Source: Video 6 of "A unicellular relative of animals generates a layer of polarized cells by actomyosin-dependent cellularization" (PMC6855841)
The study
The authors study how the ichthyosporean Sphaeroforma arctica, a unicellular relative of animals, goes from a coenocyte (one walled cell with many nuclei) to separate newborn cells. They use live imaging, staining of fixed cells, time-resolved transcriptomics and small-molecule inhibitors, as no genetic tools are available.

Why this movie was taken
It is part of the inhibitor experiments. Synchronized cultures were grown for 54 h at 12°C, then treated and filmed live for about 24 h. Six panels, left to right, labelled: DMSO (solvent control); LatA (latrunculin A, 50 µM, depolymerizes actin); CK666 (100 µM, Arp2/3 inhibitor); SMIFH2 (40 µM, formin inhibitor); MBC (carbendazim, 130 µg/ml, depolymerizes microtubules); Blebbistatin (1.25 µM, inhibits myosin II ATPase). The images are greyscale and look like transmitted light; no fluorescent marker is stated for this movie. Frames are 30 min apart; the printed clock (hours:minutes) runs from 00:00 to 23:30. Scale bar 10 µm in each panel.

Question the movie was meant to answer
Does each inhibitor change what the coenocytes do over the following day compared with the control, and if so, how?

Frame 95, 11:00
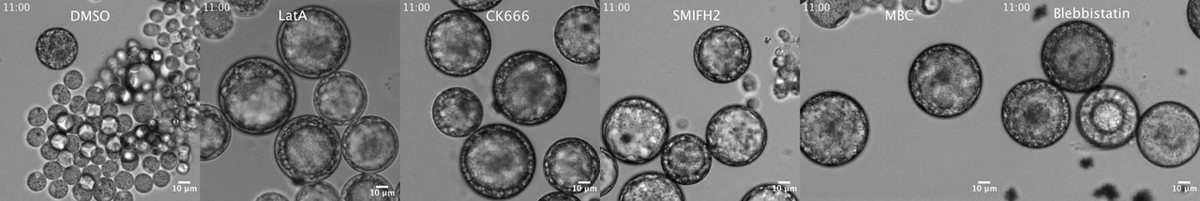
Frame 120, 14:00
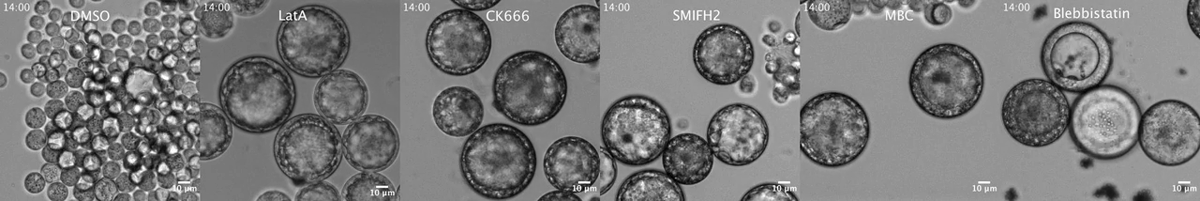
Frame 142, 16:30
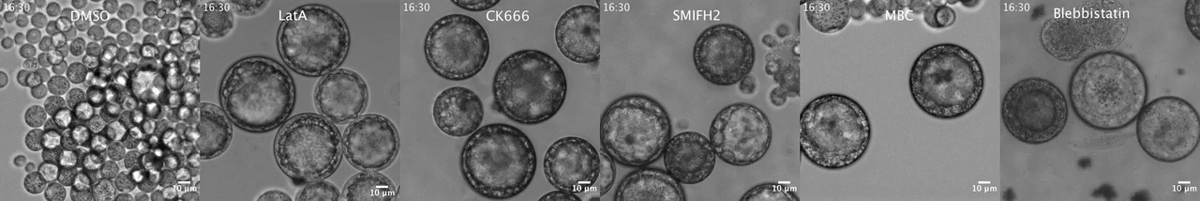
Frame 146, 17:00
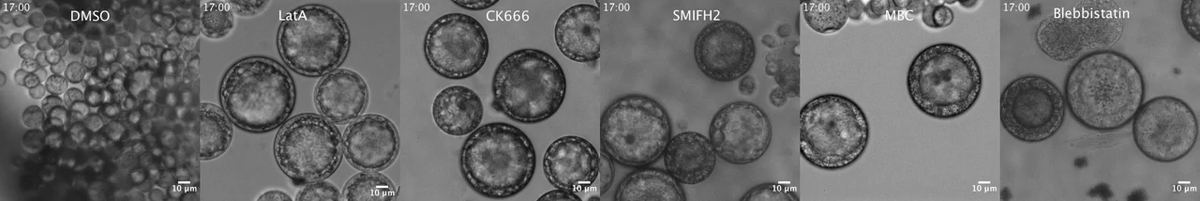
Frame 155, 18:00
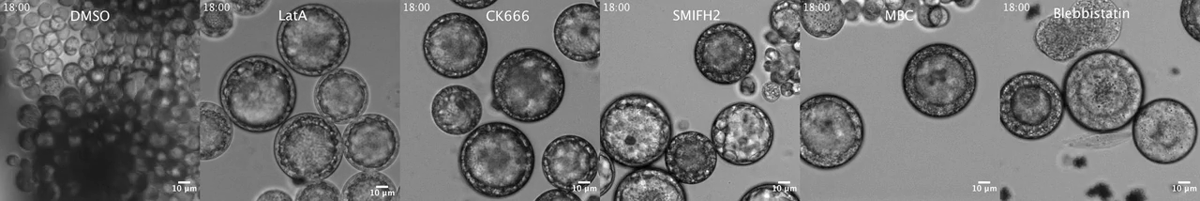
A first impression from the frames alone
A coenocyte that failed to cellularize appears to leave its wall and go on as one giant undivided cell. Seen: the dense coenocyte clears by 11:00 as a thin striated sheet appears beside it. It widens from about 51 to 78 µm with a closed round outline. After a pale, smooth phase its granular texture returns from about 14:30 to 18:00, and by the end it has granular cytoplasm around an inner compartment, like a coenocyte. Inference: wall shedding, and perhaps the next growth phase, may proceed when partitioning fails, so the cycle would lack a strict checkpoint for completed furrows. The alternative is a damaged cell swelling osmotically, with granularity changed by focus.

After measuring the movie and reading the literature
Undivided giant cells shed a coat and enlarge
With myosin II inhibited, two of the four fully tracked many-nucleus cells slipped undivided out of a collapsed coat that looks like the old wall and swelled as one round body, but whether they are alive and growing again was not tested.

No stain for wall, DNA or viability exists for this movie, so survival and cause are untested; what follows is form and size in four tracked cells of one field.

Sphaeroforma arctica grows as one walled cell with many nuclei, then carves itself into daughters that leave the old wall. Blebbistatin should stop the carving. What then happens to the wall and the undivided contents?

The observation holds. The flagged coenocyte (A) darkens at 55-57 µm, clears between 10:30 and 11:00, moves, and leaves a thin striated sheet. It is 65 µm wide at 11:30 and 84 µm at 23:30, a 3.4-fold volume rise. After a smooth phase, opacity and granules return around an inner compartment while it still widens. Focus, drift and scale do not explain this: cell D in the same field goes from 63 to 60 µm with steady brightness.

A second case was missed. Cell B darkens, begins to clear at 18:00-18:30 with its outline unchanged, then by 19:00 lies beside its own spindle-shaped sheet and widens from 62 to about 77 µm. B levels off from 22:00 and stays pale, so renewed texture is one of two. A third, C, clears and collapses. Thus two of four shed a coat and expand, one bursts, one does nothing. The three that darkened are the three that cleared. The sheets resemble translucent folded ones beside normally released daughters in untreated Video 2; I infer shed wall.

The enlarged bodies remain ambiguous. A's first-hour jump, B's plateau and C's collapse fit osmotic swelling of a damaged body. A's twelve-hour widening with returning granularity fits growth better, but contrast is not mass. A strict 'no checkpoint' reading does not follow: about ten whole LatA and CK666 cells are also undivided and do not shed in the frames sampled.

Other movies do not clearly repeat it (0 of 3). Video 8's cell with retracted furrows widens about 9% without a visible sheet. Video 7's cell jumps beside a faint cloud, having widened mostly before.

Fig 6A plots almost no flip or release under blebbistatin in more than 400 cells, so such events were rare or unscored. The nearest precedent is the paper's later treatment, where release continues and includes one big central cell among small ones. Undivided shedding and later widening were not found there, nor in passages of three related papers. Shedding is likely; regrowth is open. Live wall, DNA and viability stains, with an inactive enantiomer and osmotic support, would decide it.

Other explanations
(a) Rupture of a weakened wall, then osmotic swelling of a damaged or dying protoplast: about 0.5 for the enlargement. FOR: A gains 1.57x volume in the first hour, the cleared stage looks dilute, C collapses, B plateaus and stays pale, Video 8's cell swells with no sheet. AGAINST: A keeps widening for 12 h as a closed sphere while texture and opacity return, which passive dilution alone does not predict (contrast is not dry mass).
(b) Focus or scale artefact, <0.03: cell D and debris in the same field are steady; the bodies displace neighbours.
(c) Sheet is unrelated debris, about 0.1: each appears at the time and place of one cell's clearing, 2 of 2. B's sheet touches C's burst debris, so some mixing is possible there.
(d) Hidden internal division, <0.1: no facets or daughters in A for 12 h; the central specks are unresolved.
(e) Off-target, phototoxic or illumination effect of blebbistatin as cause of the clearing, about 0.25: no inactive enantiomer. LatA and CK666 cells are also unpartitioned and do not shed, so failed partition alone is not sufficient.

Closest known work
Nearest, opened: PMC6855841 (source). Same: after late blebbistatin, release occurs without flip and includes one big central cell. Differs: a cell layer already existed and many small cells came out. Left as new: a wholly undivided body leaving a coat, and its later widening (2 of 4 cells).
PMC13710129 (2026, microtubules in S. arctica cellularization; opened, passages): MBC delays release and gives cells of variable size and nuclear content; myosin II cited from the source. No undivided shedding found.
PMC6013282 (Ondracka 2018; opened, passages): nuclear divisions follow a size-independent 11-12 h timer in untreated cells; related uncoupling only.
PMC8963540 (sedimentation mutants; opened, passages): clumps from incomplete separation after normal partition.
Searches on Chlamydomonas, Plasmodium, chytrids and wall shedding gave no direct match in titles and openings; none of those papers was opened. Much ichthyosporean literature lies outside this open collection.

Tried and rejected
First circle tracking lost cells when they jumped; reseeded fits were checked by eye and B's last two points refitted. Hough sizing of DMSO newborns missed many cells, so growth rates are not compared and the regrowth reading lacks that test. Early Video 7 diameters are weak (low gradient). The Video 7 cloud may be glare or motion and is not counted. A cleared body entering at the lower right at 20:30 has no visible origin and is not counted. The 'no checkpoint' claim is set aside: LatA and CK666 cells are unpartitioned and do not shed. The regrowth probability was lowered on re-checking because B plateaus and stays pale.

